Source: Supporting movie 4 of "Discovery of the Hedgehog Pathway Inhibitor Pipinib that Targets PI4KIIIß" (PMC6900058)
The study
The authors study a small molecule, Pipinib, in mouse cells, asking how it relates to Hedgehog signalling and to the membrane lipid phosphatidylinositol 4-phosphate (PI4P), which is made by several PI4-kinases at different places in the cell, including the Golgi.

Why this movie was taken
It is the compound-treated movie of a live-imaging set; DMSO-treated cells are the control. Living NIH/3T3 mouse fibroblasts were transfected with YFP-PH(FAPP1), a fluorescent sensor that binds PI4P (yellow), so its brightness in a place reports where the sensor is. A Golgi marker, GT-CFP, was used in the same experiment but is shown in a separate movie. Single panel. The printed clock runs from -10:05 to 16:02, apparently min:s relative to compound addition; 23 frames, so roughly 1.2 min apart on average. A label in the frame marks 30 µM Pipinib. Scale bar 10 µm.

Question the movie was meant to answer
Does the amount or distribution of the PI4P sensor in the cell change after the compound is added, and if so, where and how soon?

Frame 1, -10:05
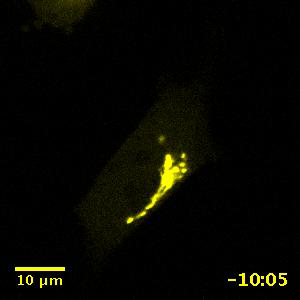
This fibroblast holds most of its PI4P sensor on the Golgi: the companion GT-CFP movie follows the same cell on the same clock, and its Golgi marker traces the same ribbon. In mammalian cells, the Golgi kinases PI4KIIIβ and PI4KIIα make PI4P there, while OSBP carries it to the ER in exchange for cholesterol and the phosphatase Sac1 destroys it (PMC10664280). The lipid helps recruit proteins for vesicle formation and lipid transport. The FAPP1 PH domain needs both PI4P and the small GTPase Arf1, so it favours the Golgi over other PI4P pools (PMC6567041), and its release could reflect loss of either partner.

Ten minutes before compound addition, the Golgi is well supplied with accessible PI4P: the sensor fills a dense body, a tapering tail of linked elements probably curving around the nucleus, and several rounded elements beside the body. Only a faint haze of unbound sensor outlines the rest of the elongated cell, and no plasma-membrane rim stands out. The densest membranes look saturated, so a modest early loss there could go unnoticed.

The experiment will ask whether Pipinib disturbs this steady state. If it blocks Golgi PI4P synthesis, continuing turnover should release sensor into the cytosol; if it acts on another PI4P pool, the Golgi signal could persist.

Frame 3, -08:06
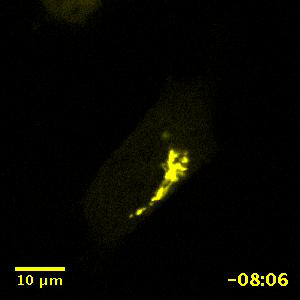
The Golgi is rearranging its membranes while keeping its PI4P, and this is still eight minutes before Pipinib. Over two minutes, the nearly continuous tail separates into brighter islands joined by thin or undetectable links, and its outermost element dims. The separate rounded elements beside the main body give way to a more joined, branched outline.

Changes this fast fit normal ribbon dynamics: Golgi stacks are linked by tubules that, in other mammalian cells, continually form and break as motors pull on them along microtubules. The joining could be true fusion or just elements moving closer together, and some gaps may be links that left the focal plane.

The main body stays densely labelled and the cytosolic haze does not rise, so there is no sign of sensor being released from Golgi membranes. Gaps in the tail or changes in Golgi shape after addition will therefore not, alone, indicate a drug effect; sustained Golgi dimming with a brighter cytosol would be more telling.

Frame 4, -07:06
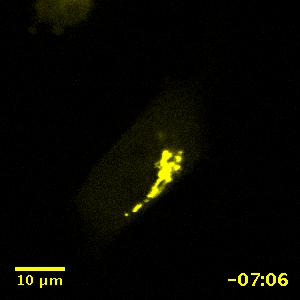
The Golgi keeps its PI4P and re-forms a strong link along its ribbon, still seven minutes before Pipinib. The thin, weakly labelled neck between the main body and the middle of the tail is now a bright strand beside a small gap, while the outer tail islands remain separate. The branched side of the body again looks like rounded elements, which supports continual making and breaking of contacts rather than progressive fragmentation.

The outermost tail element, which had dimmed earlier, is now a compact bright point, so that loss was reversible. The body and tail look fuller and sharper with no large change in the cytosolic haze. The Golgi marker of the same cell brightens alongside the sensor and their ratio hardly changes, so a small focus shift explains this better than new sensor recruitment. The faint isolated spot near the body dims in the sensor and in the Golgi marker together, so it is probably an outlying Golgi element leaving focus rather than an endosome. Golgi brightness therefore varies in both directions before treatment.

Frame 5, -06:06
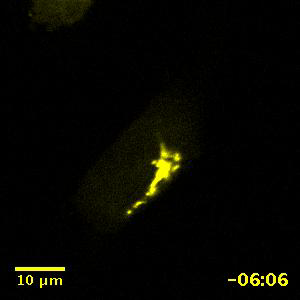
The Golgi extends a tapering process about 2 µm long from the end of its main body, away from the tail. It carries PI4P sensor along its length and fades toward where the faint isolated spot lay, so that spot may have been an out-of-focus part of the same membrane rather than a separate carrier. In other mammalian cells, motors draw PI4P-rich trans-Golgi membrane into tubules that can become carriers. No carrier detaches here, and a ribbon edge tilting into focus could look similar. Overexpressed FAPP PH domains can also deform membranes, so the sensor itself may contribute.

Elsewhere the ribbon keeps remodelling. The lobe at the base of the process dims and narrows, the side elements pull away from the core, and the small gap in the neck disappears. The outer tail islands thin and lie closer together. Because the core stays saturated and the cytosolic haze does not rise, this looks like membrane rearrangement or a focus shift rather than PI4P loss, still six minutes before Pipinib.

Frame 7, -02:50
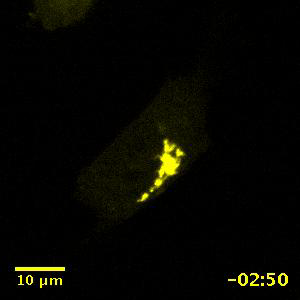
The Golgi draws into a shorter, thicker form while keeping its PI4P, still almost three minutes before Pipinib. Its long axis shrinks from about 16 to 14 µm as the tail tip moves in toward the body. The body also shifts by 1-2 µm, but the cell's outline moves at least as far in the same direction while the neighbouring cell stays in place. The shift is therefore mostly whole-cell movement or a change of cell shape, not stage drift or the Golgi travelling through the cytoplasm. The shortening could come from motors drawing elements together along microtubules, though tilt or a new focal plane could contribute.

The ribbon's links change too. The two outer tail islands first come together and then appear as one larger, tapered element, while the continuous neck breaks into beads. The process on the body's far end becomes a short knob. The faint spot lies beyond it, across a gap, so a link between them remains unproven.

The cytosolic haze outlines the cell more clearly, probably through a different focal plane or cell shape. Sensor relative to the Golgi marker falls by about a fifth, mainly because the marker brightens. A change of that size can thus occur without drug, and a sharper outline after addition would be weak evidence of an effect.

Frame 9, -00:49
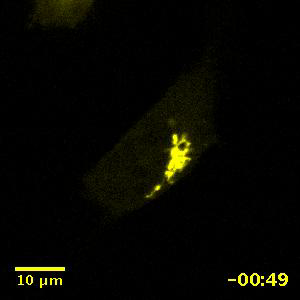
The whole fibroblast shifts, carrying its Golgi about 2 µm with it, and the Golgi still holds its PI4P less than a minute before Pipinib. The cell's outline moves the same way by about 2 µm while the neighbour stays nearly in place, which suggests continuing cell migration or contraction.

Within the ribbon, side elements that bordered a notch progressively surround a sensor-poor hole about 1.5 µm wide. The Golgi marker outlines the same hole, so this is a loop of Golgi membrane around cytoplasm rather than sensor on the rim of a vacuole. The inner tail bead draws close to the body, while the outer tail briefly forms a continuous strand, then thins and separates across a faint or out-of-focus gap. The faint spot keeps pace with the Golgi, so a free carrier is less likely.

The core remains saturated, the sensor keeps its level relative to the Golgi marker, and the cytosolic haze does not clearly rise. Ribbon breakage and cell movement are thus part of the pre-treatment baseline.

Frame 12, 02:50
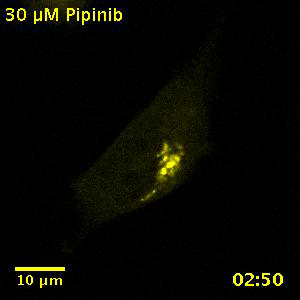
The Golgi loses more than half of its PI4P sensor within three minutes of Pipinib addition, and most of the drop falls in the last minute. At 00:49 and 01:50 the body is still bright, but its saturated area has begun to shrink, and where it is not saturated the sensor has fallen by about a fifth relative to the Golgi marker. That first dip is no bigger than one seen before addition, so it only hints at an early start. By 02:50 the ratio is down by nearly 60%: the body has dimmed to a few bright patches, the loop's outer membranes are faint, and the tail is a thin strand apart from the body.

This exceeds the pre-treatment fluctuations. The companion GT-CFP movie shows the same Golgi undimmed at the same moment, so focus, tilt or loss of the organelle cannot explain it. In the DMSO control cell the ratio is unchanged between 00:36 and 02:51.

The cytosolic haze is about a quarter stronger, consistent with sensor leaving membranes. If Pipinib blocks a Golgi PI4-kinase, such as PI4KIIIβ, continued removal by Sac1 and lipid exchange could drain PI4P this quickly; reduced Arf1 binding remains an alternative. The patchiness probably exposes uneven sensor density that saturation had masked, because the marked Golgi body is not broken up.

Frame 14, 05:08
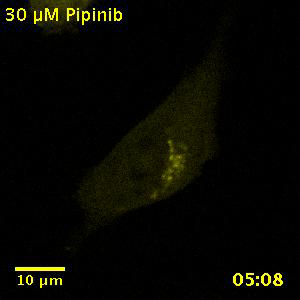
The Golgi has now lost about four fifths of its PI4P sensor, and the freed sensor is collecting in the cytosol. At 03:53 only a few bright patches remain in the body, already below saturation, and by 05:08 these are dim specks. Over the same interval the haze rises through the whole cell, to nearly half above its pre-addition level. Bleaching would dim both pools, so this opposite change strongly supports release from membranes, and the steady Golgi marker rules out a focus change as the cause.

Removal of PI4P appears to be outpacing its synthesis. In kidney epithelial cells, five minutes of the PI4KIIIβ inhibitor PIK93 removes about 75% of OSBP, another PI4P-binding protein, from the trans-Golgi (PMC10664280). A block of that kinase therefore fits the speed seen here, although loss of Arf1 could look the same. The sensor gathers on no other membrane, but because it favours membranes with Arf1, PI4P elsewhere could go undetected.

The remaining signal traces an elongated body with a beaded arm and a short spot where the tail was. The tail membrane itself is still there: GT-CFP marks a bright body and a beaded tail ending in a knob. The Golgi has lost its sensor without dispersing.

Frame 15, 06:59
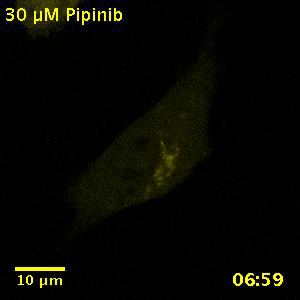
The Golgi's loss of PI4P sensor is slowing, leaving a weak pool on its membranes, about a seventh of the starting level relative to the Golgi marker. The body dims only modestly over these two minutes, compared with the steep fall before 05:08, and the cytosolic haze stops rising and slips back by about a sixth. Most of the releasable sensor has probably already left. What remains could reflect PI4P from another Golgi kinase such as PI4KIIα, incomplete inhibition, or sensor still held partly by Arf1. Since the haze also falls, bleaching may contribute to the small further dimming.

The remaining sensor traces a forked Golgi: the beaded arm thins, a second arm now joins the body, and the far half of the body separates into strands around a dimmer gap. The tail spot softens. In the GT-CFP movie the tail now breaks away from the body into a few round beads, and small spots lie beyond the body's far end, so the ribbon is reshaping as well as losing sensor. Its pieces stay grouped in the same part of the cell, so it has not scattered. Cell and neighbour both shift about 2 µm the same way, so this displacement is probably stage drift rather than migration.

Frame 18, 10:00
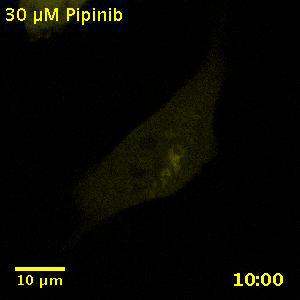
The Golgi settles into a low-PI4P state, with a small pool of sensor, about a tenth of the starting level, that neither recovers nor disappears. Most of this interval's change comes by 08:00, when the beaded arm and sharp puncta fade, and two soft patches of the body then persist to 10:00 while the tail spot sinks almost into the haze. The cytosolic haze dips slightly and recovers, so little further release is evident. The Golgi marker stays bright and sharp, so the softening is sensor sinking toward the haze rather than a focus shift.

The marker also shows real remodelling. The arm at the body's far end draws out into a fine process at 08:00 and by 09:00 is a group of separate small spots, while the tail persists as beads, hardly visible by sensor. The plateau suggests slow residual PI4P synthesis balancing removal, although Arf1-held sensor, or slight spill-over from the bright GT-CFP, could add to it.

Beside the Golgi, two round sensor-poor areas about 3 µm wide stand within the haze. They can already be made out before Pipinib, so they are not new vacuoles; they are probably nucleoli, which would mean that unbound sensor was in the nucleus from the start. The neighbour, cell and Golgi move together, again pointing to stage drift.

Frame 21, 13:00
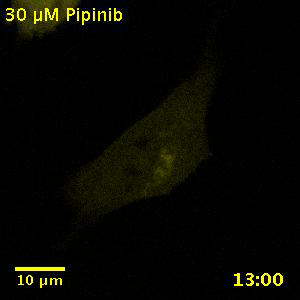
The Golgi stays in its low-PI4P state, so the loss is sustained to 13 minutes after Pipinib with no sign of recovery. The same two soft patches remain beside the presumed nucleoli. The brighter one fades a little further, leaving the two more alike, while the dip at 12:00 and partial return at 13:00 are within noise. The cytosolic haze is essentially unchanged, so little more sensor is being released.

This persistence suggests that residual synthesis and removal remain nearly balanced at a low level, and that no other kinase has visibly restored the Golgi pool. Whether the block is reversible would need a washout. The Golgi marker holds steady as a compact body, a beaded tail and a short row of small spots beyond the body's far end. The organelle therefore remains in place while its sensor stays near a tenth of the starting level.

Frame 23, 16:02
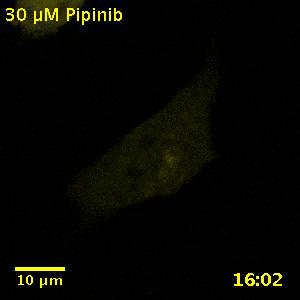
The Golgi remains depleted of PI4P sensor 16 minutes after Pipinib, with no recovery. Its two soft patches blend together at 14:00; by 16:02 the one farther from the former tail is a small bright spot and the other is barely above the haze. The haze also dims across the cell, and the neighbour dims slightly. This shared decline, unlike the opposite changes before 05:08, points to bleaching or weaker excitation more than renewed release. The Golgi marker is as bright and sharp as before, so focus is not the reason. The Golgi pool falls somewhat more than the haze, so slow further PI4P loss may be hidden within it. The lasting spot lies on the marked Golgi body, which probably keeps some PI4P or Arf1.

Overall, this cell's Golgi lost more than half of its sensor by 02:50, about four fifths by five minutes, and stayed depleted. That fits sustained inhibition of Golgi PI4P synthesis, probably by PI4KIIIβ, but the sensor alone cannot identify the kinase or exclude Arf1 loss. GT-CFP shows that the Golgi itself persists, compact but with its tail in beads. In the DMSO cell the sensor dims partly but still labels the ribbon brightly at 16:20, so the near-complete loss goes with the compound.

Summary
Golgi PI4P is a steady state: kinases make it while Sac1 and lipid-exchange proteins remove it. The FAPP1 sensor binds PI4P together with Arf1, so it reports a pool available on Golgi membranes. From -10:05 to -00:49, this fibroblast kept a densely labelled Golgi ribbon whose tail and side elements broke, rejoined and shortened while the core stayed saturated. At 00:49 and 01:50 after Pipinib the body was still bright, with only a hint of loss. By 02:50 the sensor had fallen by more than half relative to the GT-CFP Golgi marker of the same cell, and by 05:08 to about a fifth, as it rose in the cytosol. Loss then slowed, and from about 08:00 a pool of roughly a tenth persisted, fading slightly by 16:02, with no recovery. The marker stayed bright throughout. Blocked synthesis with continuing removal would explain this course. PI4KIIIβ is the likeliest target, judging from other cells, but this movie does not identify it, and loss of Arf1 could also release the sensor.

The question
Yes: the sensor leaves the Golgi and spreads through the cytosol. Loss is clear at 02:50, and most has gone by 05:08; a start by 00:49 is possible but within earlier variation. Golgi dimming against a rising haze (compare -00:49, 02:50 and 05:08) argues against bleaching alone, and the undimmed GT-CFP signal argues against focus or loss of the organelle. In the DMSO cell the sensor signal falls by about a third at 06:20, partly returns, and still marks a bright ribbon at 16:20, so the near-complete loss is specific to the treated cell. For redistribution and timing the movie answers clearly. It only partly shows that PI4P itself falls: there is one cell per condition, and Arf1 was not measured. Total PI4P, other PI4P pools and Hedgehog signalling remain untested here.

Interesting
First, sensor loss is fast and then nearly stops, leaving a small Golgi pool. PI4KIIα, incomplete inhibition, Arf1 binding or slight GT-CFP spill-over could account for it. I am fairly sure of the plateau and unsure of its cause. PI4KIIα knockdown, a Pipinib dose series, an Arf1-independent sensor such as P4M and a cell with GT-CFP alone would separate these.

Second, the Golgi changes shape as well as losing sensor. In the GT-CFP movie the tail breaks into round beads by 06:59 and a far-end arm becomes small spots by 09:00, while the body stays compact. The tail seems to vanish from the sensor movie, but its sensor falls in step with the body's relative to the marker, so it does not appear to drain faster. Whether PI4P loss causes the beading is uncertain, since ribbons also break before treatment and late in the DMSO cell; more cells would decide.

Third, two round sensor-poor areas beside the Golgi are visible before Pipinib and stand out more as the haze rises. They are probably nucleoli, implying that unbound sensor is in the nucleus throughout and that freed sensor spreads there too, so measuring only cytoplasm would underestimate release. Confidence is moderate; DNA and nucleolar labels would decide.

